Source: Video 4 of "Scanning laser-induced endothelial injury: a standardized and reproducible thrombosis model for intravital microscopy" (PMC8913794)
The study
The authors use the 405 nm laser of a confocal microscope to injure the wall of mesenteric veins in living, anaesthetised young male C57BL/6 mice, and image platelets and fibrin afterwards.

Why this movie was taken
The file carries no descriptive caption. It probably belongs to the supplementary guidance on choosing and preparing vessels, where the appearance of the autofluorescent wall fibres is used to judge vessel relaxation and movement. This is inferred, and whether the laser is fired during the clip is not stated. Green is probably autofluorescence of elastin/collagen fibres in the internal elastic membrane (488 nm channel); magenta is probably platelets labelled with Dylight-649 anti-GPIbβ antibody. The circle "S1:1" is probably the software region defining the laser target; by the scale bar it is about 100 µm across. Single panel, 153 frames; no clock is printed and the frame interval is unknown. Scale bar 100 µm.

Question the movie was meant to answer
How do the vessel wall fibres and the labelled platelets behave over time, inside and outside the circle?

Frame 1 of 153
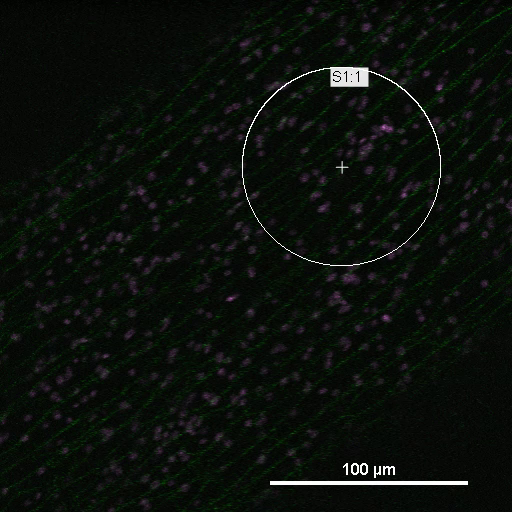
The wall of a mesenteric vein is being filmed in a living mouse, near the boundary between its matrix and the flowing blood. An intact endothelium, unlabelled here, normally lines the lumen and keeps platelets quiescent with nitric oxide, prostacyclin and ectonucleotidases, while hiding the collagen and von Willebrand factor beneath it. Elastic fibres below it let the thin wall stretch and recoil. The study uses a 405 nm laser to break this barrier. The circle probably marks that target, though whether the laser fires in this clip is unknown.

At the start, the wall looks continuous and under even tension: autofluorescent fibres, probably elastin and collagen, run nearly straight and parallel along the vein and cross the circle without gaps or distortion. GPIbβ, part of the platelet receptor for von Willebrand factor, marks platelets as mostly separate spots across the roughly 200 µm wide vessel. A few small groups lie inside and outside the circle, the brightest within it, but there is no thrombus. The platelets are probably passing close to the wall or briefly tethered to it; one frame cannot separate these, and scanning can distort moving cells. Whether spots persist in place will show which.

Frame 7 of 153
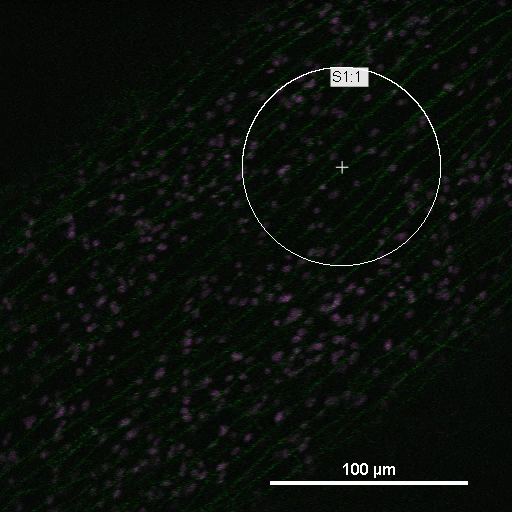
The blood carries almost all these platelets along the vein rather than leaving them on the wall, which largely settles the question left by the first frame. The GPIbβ-labelled pattern shifts along the vein axis by roughly 50 µm per frame, from the target's end of the field toward the far end, so the target lies upstream. Single platelets are hard to pair by eye because they travel at different speeds. The bright group in the circle has moved off and built nothing.

One platelet does stay. Since frame 2 it has held its place to within about half a micrometre at the vein's margin, some 130 µm from the target's centre, while the blood passed it. It is probably tethered briefly, perhaps through von Willebrand factor, and has recruited no others.

Platelets are denser along both flanks of the vein than along its axis. In other systems red cells push platelets toward the wall (PMC8539585), so the optical section may cut that platelet-rich layer at the flanks. GPIbβ is present on resting platelets too, so the label does not report activation. The fibres keep their course and spacing, and nothing yet indicates injury.

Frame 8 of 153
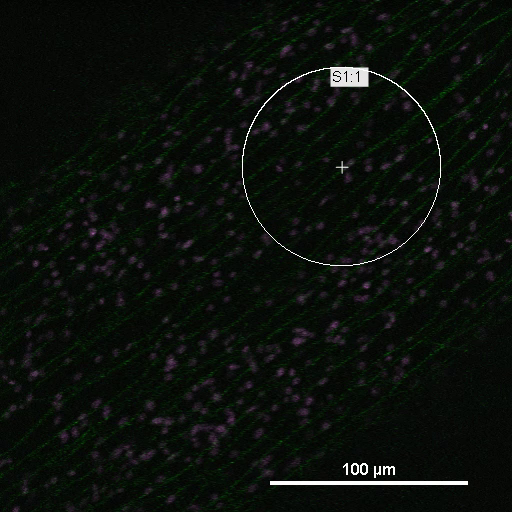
The platelets are still streaming past an intact-looking wall. The GPIbβ-labelled groups below the circle have been carried on and replaced by a different arrangement, while the single platelet held at the vein's margin is still in place and still alone. Inside the circle, platelets now gather toward its lower edge, where few lay one frame earlier. That edge reaches into one of the vein's platelet-rich flanks, and captured platelets should persist and accumulate, so uneven delivery by the blood is a better reading than recruitment to the target.

Outside the circle, several platelets form an open arc around an unlabelled space roughly 15 µm across. They could be skirting or riding on an unlabelled cell such as a leukocyte, but a chance arrangement is equally possible from a single frame.

The elastic fibres hold the same paths and spacing while the platelets change. The wall is therefore steady between these frames, and the turnover belongs to the blood, not to the vein moving or contracting.

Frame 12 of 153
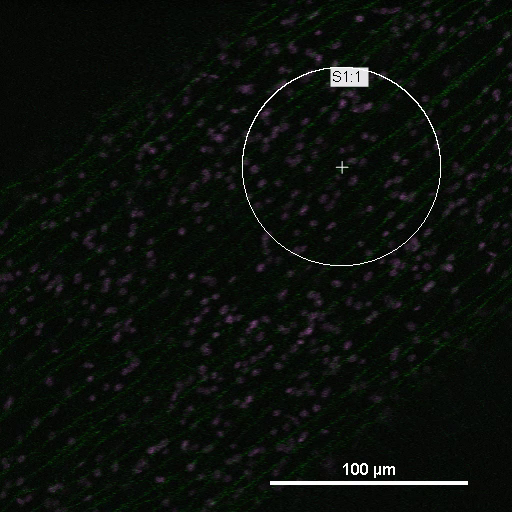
The platelets keep streaming past the wall with almost no foothold. The gathering at the lower edge of the circle had gone by the next frame and the open arc outside it did not persist, so the arc was probably a chance arrangement or a passing cell. A small bright GPIbβ-labelled group formed at that lower edge one frame before the current one and is already gone. The lone platelet at the vein's margin stayed put until about frame 8; a spot remained near its site up to the current frame, and no deposit grew around it.

The circle now holds more platelets than two frames earlier, about 66 against 55. The elastic fibres have meanwhile faded across most of the circle and the tissue below it, although they were clear two frames ago. Fibres on the vein's margin beyond the circle's upper left have instead sharpened. The vein wall has therefore probably moved through the optical section, perhaps with breathing or the pulse, and bowed as it did so; whether this also changed the platelet count cannot be told from one episode. The earlier notes' steadiness holds for sideways position only. The fibres keep their course, with no gap or distortion suggesting injury.

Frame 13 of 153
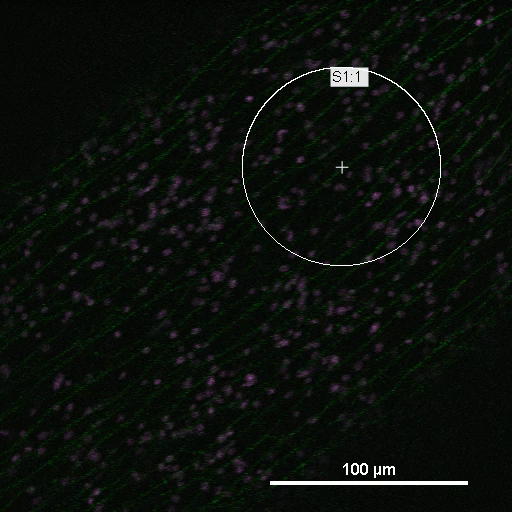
The vein wall has probably begun moving back toward the optical section. Elastic fibres that had faded in the lower left of the circle and in the tissue just below it are traceable again along their former paths, although over the vein as a whole they are still fainter than usual. Partial recovery within a single frame argues that the fading was neither bleaching nor fibre damage, since neither would reverse so fast. It fits small movements in depth, which breathing, the pulse or changes in vessel filling could cause.

The circle holds about as many platelets as a frame ago, with fewer toward its lower left and more toward its lower right. Platelet number therefore does not simply follow how much wall the section cuts; uneven delivery by the blood must contribute. The GPIbβ-labelled pattern has been replaced throughout, and the platelet held earlier at the vein's margin is no longer at its site. The wall shows no lasting platelet capture in the target.

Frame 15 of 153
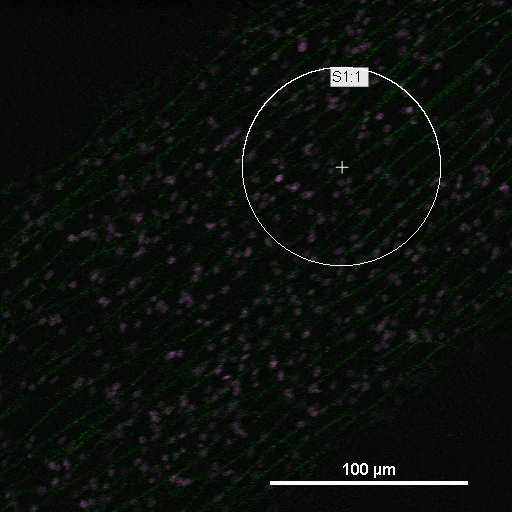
The platelets are still being carried past without lasting capture. A bright GPIbβ-labelled group in the lower left of the circle one frame ago has given way to separate bright platelets nearby; these do not lie downstream of it along the vein axis, so they are probably new arrivals. Just outside the circle's left edge, a short row of signal about 13 µm long lies along the vein axis. It is probably a few platelets travelling in file with the flow, because scanning would stretch a platelet moving at this pace by only about 1 µm.

The wall completed its return one frame ago, when elastic fibres were clear again throughout the circle and in the tissue below it; those below have since faded slightly. Fibres on the vein's margin beyond the circle's upper left did the opposite, clear while the centre was faint and faint when the centre cleared. A curved wall that bows through the section would give this exchange. The fibres' unbroken, unchanged paths argue against constriction or injury.

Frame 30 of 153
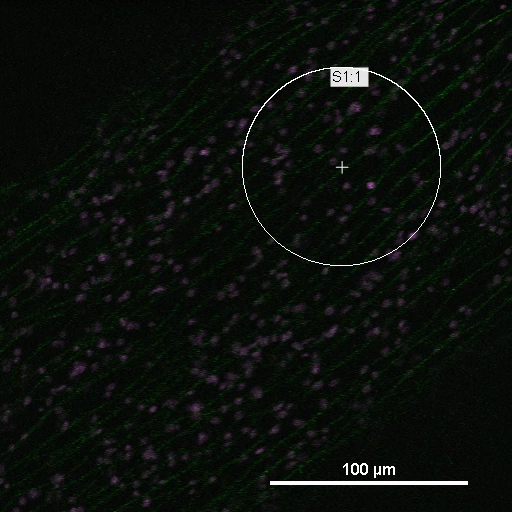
The vein is still holding its non-thrombotic state: across these fifteen frames, platelets keep arriving and leaving without building a deposit. A crowd just outside the circle's left edge and a later band below it were both carried away, while the circle went from sparse to fuller and back. The bright platelet now just beside the target's centre was not there three frames ago, so it is probably passing, or at most newly tethered. A damaged endothelium would be expected to retain platelets and recruit more, so nothing here suggests that the laser has injured this wall.

Platelets still crowd along both flanks of the vein, at about one and a half times their density along the axis. The elastic fibres are faintest along the axis too, and platelets there tend to move somewhat farther per frame than at the margins. A domed wall would explain all three: the flat optical section dips deeper into the lumen at the centre and grazes the platelet-rich layer beside the wall at the flanks. The target straddles the axis, so its sparseness need not mean that platelets avoid it. The fibres show no bunching or waviness to suggest smooth-muscle contraction.

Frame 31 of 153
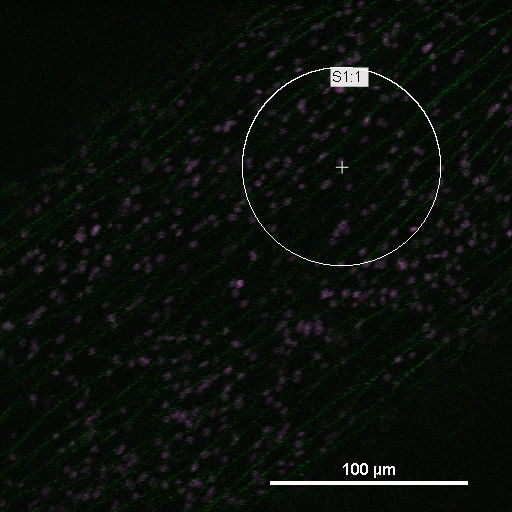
The wall has dropped away from the optical section again while the blood carries a fresh set of platelets past it. Elastic fibres fade through the circle and the tissue below it, more strongly than a frame ago, much as they did around frame 12. The fibres that remain traceable keep their paths, so this is probably another brief movement in depth rather than constriction or injury.

The one candidate for tethering in the target has gone. The bright GPIbβ-labelled platelet beside its centre has no counterpart there now; a bright pair lies about 80 µm downstream on the same line, at the fast end of the range of steps seen here, so it may be the same platelet in transit. It left no platelets behind, as a lasting adhesive site probably would have.

Platelets now fill more of the circle's left half, and a small elongated group, roughly 10 µm long, lies in its lower part. Similar groups and a loose row have appeared below the circle, in the platelet-rich flank, so this clustering is not specific to the target and uneven delivery is the likelier cause.

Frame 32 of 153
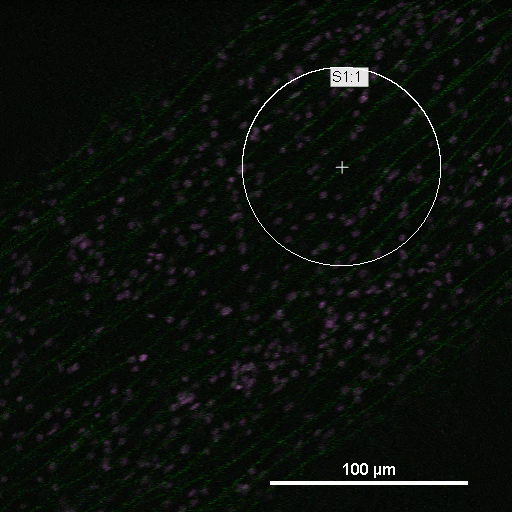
The wall has started moving back toward the optical section while platelets keep flowing past. Elastic fibres are somewhat clearer in the circle and in the tissue below it than a frame ago, along unchanged paths, though still fainter than usual. The platelets have been replaced, but their number in the circle has hardly changed, so their delivery does not simply follow the wall's depth.

The elongated group in the lower circle and the loose row beneath it have gone, confirming that neither was a lasting deposit. Well below the circle, a cluster about 12 µm across surrounds a dimmer centre, and a looser group lies farther off to the left. A compact group lay about 40 µm upstream of the cluster a frame earlier, within the range of steps the flow produces, so the cluster may be that group carried along. Platelets riding on or around a leukocyte would fit its size and hollow centre. Leukocytes are unlabelled, however, and a small passing aggregate or a chance arrangement is also possible. Both lie outside the target, and the intact fibres give no sign of injury.

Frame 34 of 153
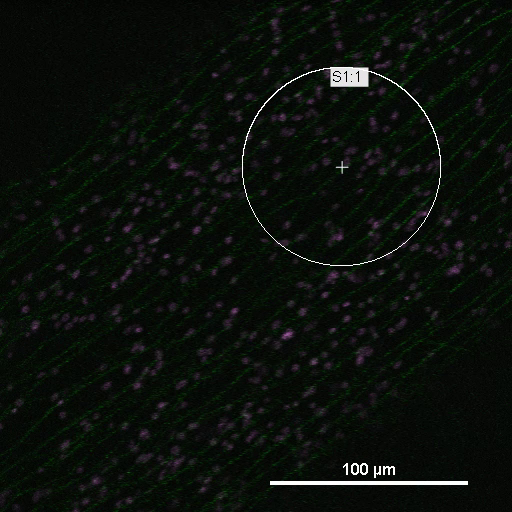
The flow has carried away or dispersed the possible leukocyte-associated cluster and the looser group within one frame interval, so neither was a lasting attachment to the wall. If platelets were riding on a leukocyte, it was not firmly arrested there; the frames still cannot tell that from a passing aggregate. A bright GPIbβ-labelled group beside the circle's left edge was equally brief, and the bright platelet now below the circle has no confident counterpart one frame earlier. The target is still not retaining platelets, as expected of an endothelium that remains functionally non-adhesive.

Elastic fibres became clear again across the circle and the tissue below it one frame ago, so this fading lasted about three frames, as briefly as the episode around frame 12. They lie within a fraction of a micrometre of their former paths, including on the vein's right side. A vein wall lifting briefly out of the section and returning, as with a breath, would fit. The fibres' continuity argues against a tear, and their unchanged course against smooth-muscle contraction.

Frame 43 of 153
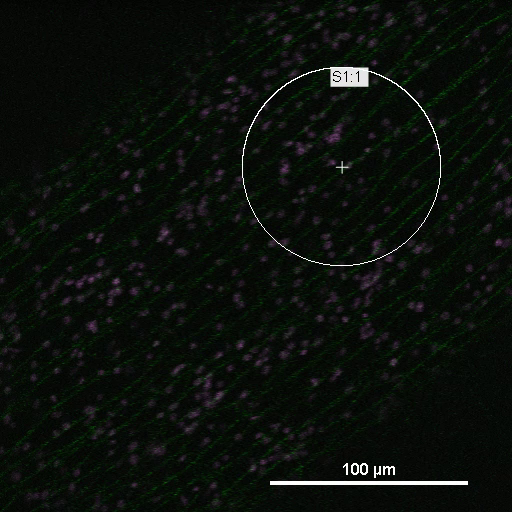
The platelets remain in transit rather than adhering, and the blood brings them in loose groups. GPIbβ-labelled platelets gather across the vein, including several places well outside the target, so this grouping is not a local response to injury. Red cells jostling them and fluctuating flow probably contribute, but small passing aggregates cannot be excluded.

Inside the circle, a compact group about 10 µm across lies just above the centre. Two frames earlier a bright group lay roughly 15 µm away along the vein axis, but on the downstream side. Platelets here travel from the target's end of the field toward the far end, some 50 µm or more per frame, so the present group cannot be that one creeping along the wall; it is a fresh arrival. Neither was a fixed deposit.

The elastic fibres cross the target unbroken on the same paths, and their clarity has stayed ordinary or better since the brief fading around frame 31. The wall is neither contracting nor drifting sideways.

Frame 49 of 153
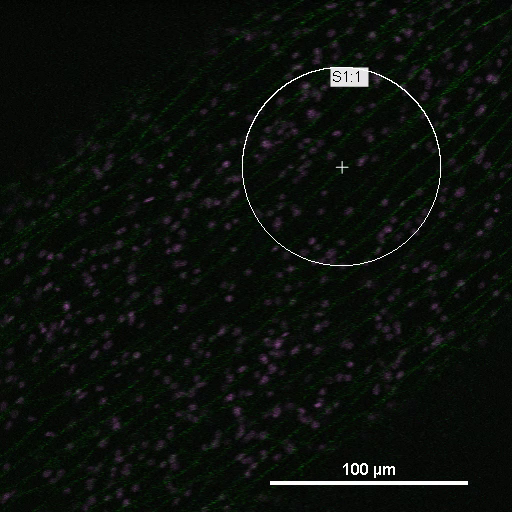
One platelet is now holding to the wall while the rest of the blood streams past. About 20 µm outside the target's left edge, a single GPIbβ-labelled platelet has kept nearly the same place since about frame 45. It is probably tethered, and it has gathered no stable group around it. Inside the target, the compact group noted above the centre was gone one frame later, and platelets now lie mainly toward the upper left and lower edge, where the circle reaches into the vein's crowded flanks.

Below the circle, platelets crowd a similar region in each of the last three frames, but the blood moves them tens of micrometres per frame, so these must be different platelets delivered repeatedly. That fits the standing platelet-rich flank, where the section probably cuts the layer beside the wall.

The elastic fibres have faded through the circle and especially below it, as they did around frames 12 and 31, so the wall is probably dipping away from the section again. The fibres still traceable keep their paths, with no sign of contraction or a break.

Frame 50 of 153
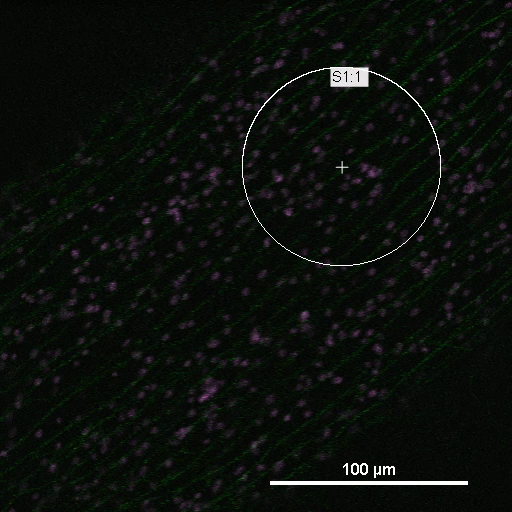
The flow has moved the tightest part of the crowd on. About 40 µm downstream along the vein axis, a compact bright GPIbβ-labelled group roughly 12 µm across now lies where platelets were scattered; its direction and distance fit the flow, so it is probably part of that crowd, although its shape differs. The flank below the circle still holds nearly as many platelets as a frame ago, only less clustered, so new ones have replaced those carried off. A standing platelet-rich layer there, supplied by passing platelets, explains both.

Inside the circle, a similar group sits just beside the centre, close to where a couple of platelets lay one frame earlier. Brief tethering there cannot be excluded, but similar groups outside the target favour chance arrival over injury. The platelet tethered just outside the target's left edge is still held and still recruits no others.

The elastic fibres are now very faint in the lower right of the circle and the tissue below it. Their visible stretches keep unchanged paths, so the wall has probably moved farther from the section rather than contracted or torn.

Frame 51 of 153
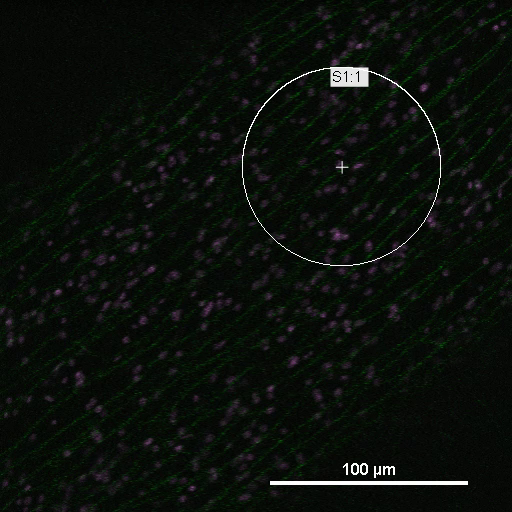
The wall has probably moved back toward the optical section. Elastic fibres sharpen through the target and recover in the tissue below it, on unchanged paths, ending a fading that lasted two frames. Fibres along the vein's margin beyond the target's upper left became no clearer, as a bowing wall would predict. Breathing, the pulse or a change in vessel filling could shift a thin-walled vein this way. Platelets have not thinned out; the circle holds slightly more, so fibre clarity alone does not predict how many appear.

The flow has carried off or dispersed both compact GPIbβ-labelled groups from the last frame, so the one beside the target's centre was not lasting tethering. A new group, roughly 8 µm across, lies in the lower part of the circle. Reaching there from the centre would mean moving oblique to the flow, so it is a separate arrival. The single platelet just outside the target's left edge is still in place. The fibres cross the target unbroken, with no sign of injury or contraction.

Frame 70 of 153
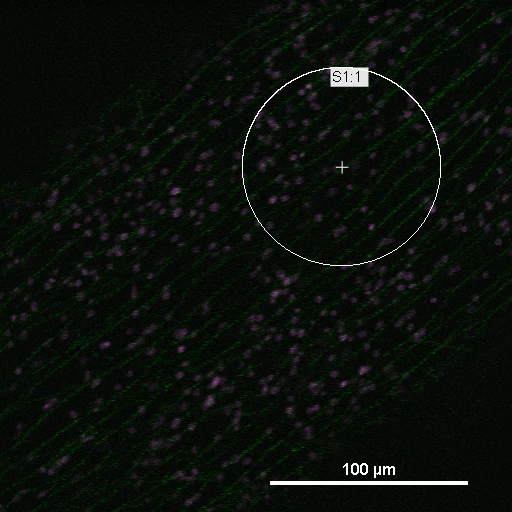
The vein keeps up its non-thrombotic state: after nineteen more frames of passing platelets, nothing has built up on the wall. The platelet tethered just outside the target's left edge let go around frame 55, after about ten frames, and left no deposit. The GPIbβ-labelled group in the target's lower part at frame 51 did not grow either. The loose group now just outside the lower left edge has no clear precursor three frames ago, so it is probably passing. Inside the target, platelets are denser toward the upper left, where it reaches the crowded flank, and sparser near the centre and lower right.

The elastic fibres faded again at frames 65 to 67 and returned. Similar fadings came at frames 12, 31 and 49 to 50, so the wall dips away from the section about every 18 frames. A rhythm this regular suggests a body movement, probably breathing, rather than random drift, though the frame interval is unknown. The fibres otherwise stay on the same paths without lasting loss of signal, so imaging has caused no obvious bleaching or matrix injury. Subtle endothelial damage would be invisible because those cells are unlabelled.

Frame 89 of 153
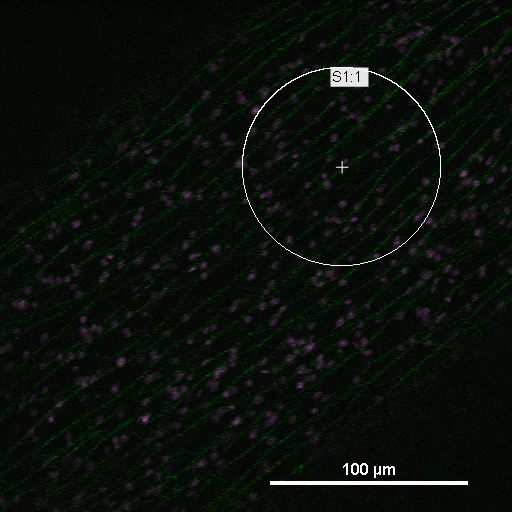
The vein wall has probably settled closer to the optical section while platelets continue to flow past. The elastic fibres are now easier to trace through the target and the tissue below it than at frame 70, and were clear in most frames from about 76 onward. Only one weaker fading interrupted this, around frame 84, on time for the wall's cycle of about 18 frames. A slow drift or a change in vessel filling has probably brought the wall nearer and made the dip shallower. The fibres' return also strengthens the case against bleaching or matrix loss.

The blood carries platelets about 60 µm downstream per frame in this stretch. GPIbβ-labelled groups in the flank below the target formed and moved on repeatedly, so the cluster there now, well outside the target, is probably another passing gathering in the platelet-rich layer. Within the target, platelets remain scattered, with a loose group in the lower part and no growing deposit. The unbroken, nearly straight fibres show neither contraction nor visible injury.

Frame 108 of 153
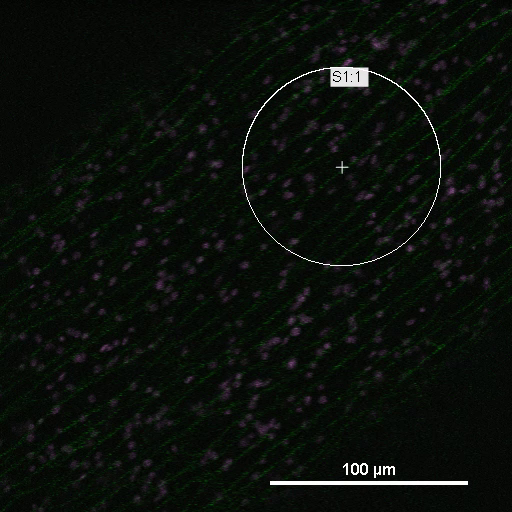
The vein still carries platelets past without retaining them in the target. Across these nineteen frames, GPIbβ-labelled groups repeatedly formed below the target and moved on, in the same flank that has been crowded throughout. One especially bright spot just below the circle three frames ago has no match now, as expected, since the flow would have taken it some 150 µm or more downstream. The loose oblique string of platelets there is therefore probably another passing arrangement. The opposite flank is thinner than usual at this moment, so delivery to the two sides does vary.

Inside the target, platelets are scattered in small groups, no denser than in matching parts of the vein outside it. The elastic fibres faded strongly at frames 102 and 103, again about 18 frames after the last dip, and are now back to their ordinary clarity throughout the target. The clearer spell around frame 89 has ended. Their unbroken, unchanged paths still show no contraction or visible injury.

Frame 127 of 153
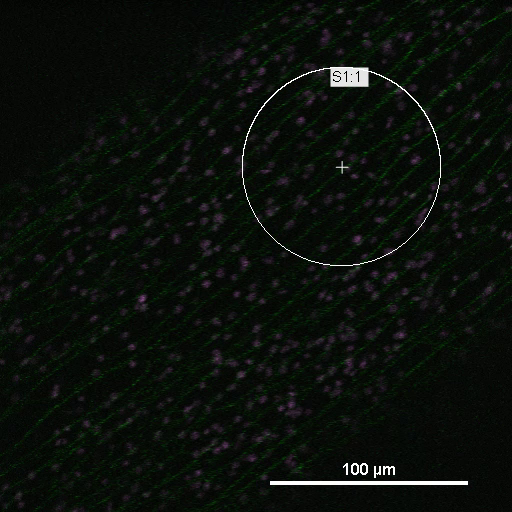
The target still shows no lasting platelet capture. The oblique string below it was gone three frames later, carried off by the flow. A bright GPIbβ-labelled group just right of the target's centre appeared about a third of the way through the interval and had also gone three frames on. It is the sort of event that could have seeded a deposit had the wall been adhesive, but it left no platelets behind.

Platelets now spread as many separate spots through the flank below the target, which stays more crowded than the vein's axis in every frame of the interval. The target, lying mainly over the axis, holds an ordinary number. The layout therefore belongs to the vein and the section, while the clusters within it come and go.

The elastic fibres faded around frames 118 and 119, close to the expected point of the wall's cycle, with a weaker dip near frame 112. They recovered and are now especially clear in the centre and right of the target. The wall probably shifted back toward the optical section. The fibres' nearly straight, unbroken paths still argue against contraction or visible matrix injury.

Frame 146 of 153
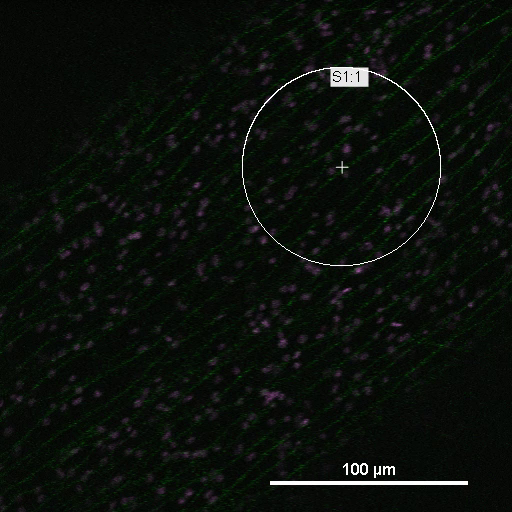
The vein remains non-thrombotic, though one platelet is again holding to its wall. A single GPIbβ-labelled platelet has stayed fixed since frame 142 on a fibre near the vein's margin, about 45 µm outside the target, while the blood moved the others some 50 µm per frame. It has recruited none. Inside the target, a group right of centre, a bright platelet in the lower part and an elongated group at the upper left each appeared in turn and were gone about three frames later. The small group now toward the lower right has no confident earlier match, and neither does a compact one about 10 µm across well below the target.

The flank below the target is still more crowded than the axis, although its clusters have changed. Just below the target, two platelets or pairs look unusually thin and bright, about 5 µm long. Resting platelets are discs that tumble in flow, so these may be seen edge-on; scanning would stretch them by only about 1 µm.

The elastic fibres dipped at frame 137, roughly on their cycle, and are again clear, continuous and nearly straight, with no sign of contraction or visible matrix injury.

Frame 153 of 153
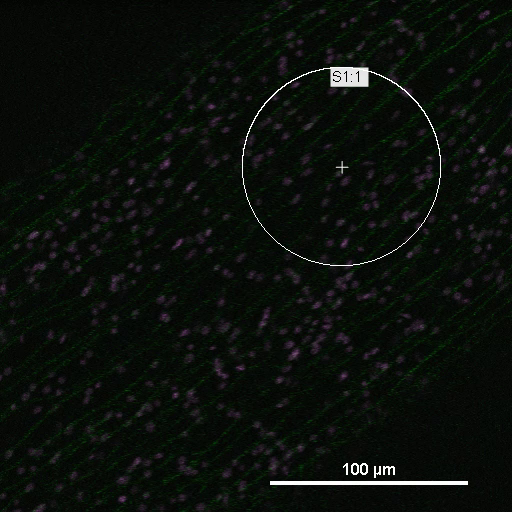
The vein ends the clip still non-thrombotic, with the blood replacing platelets along the wall up to the last frame. The platelet tethered at the vein's margin stayed until frame 149 and then left its site without seeding a deposit. The compact GPIbβ-labelled group well below the target and the thin bright platelets nearer it had gone one frame after they were last noted. A brighter pair just below the circle one frame ago has given way to a loose crowd of separate platelets. That crowd lies mostly outside the target, in the flank where earlier gatherings passed, so uneven delivery remains the likeliest cause, although its fate is not recorded.

The elastic fibres were clear in the target two frames ago but are now at their faintest of the clip, through its left, middle and lower right and in the tissue below. The fading comes 16 frames after the previous dip, close to the wall's rhythm, so the wall has probably moved out of the section once more. Return cannot be shown because the clip stops.

Overall, platelets behaved alike inside and outside the circle apart from a few single tethered ones outside it, so no laser injury is evident, though subtle endothelial damage cannot be excluded.

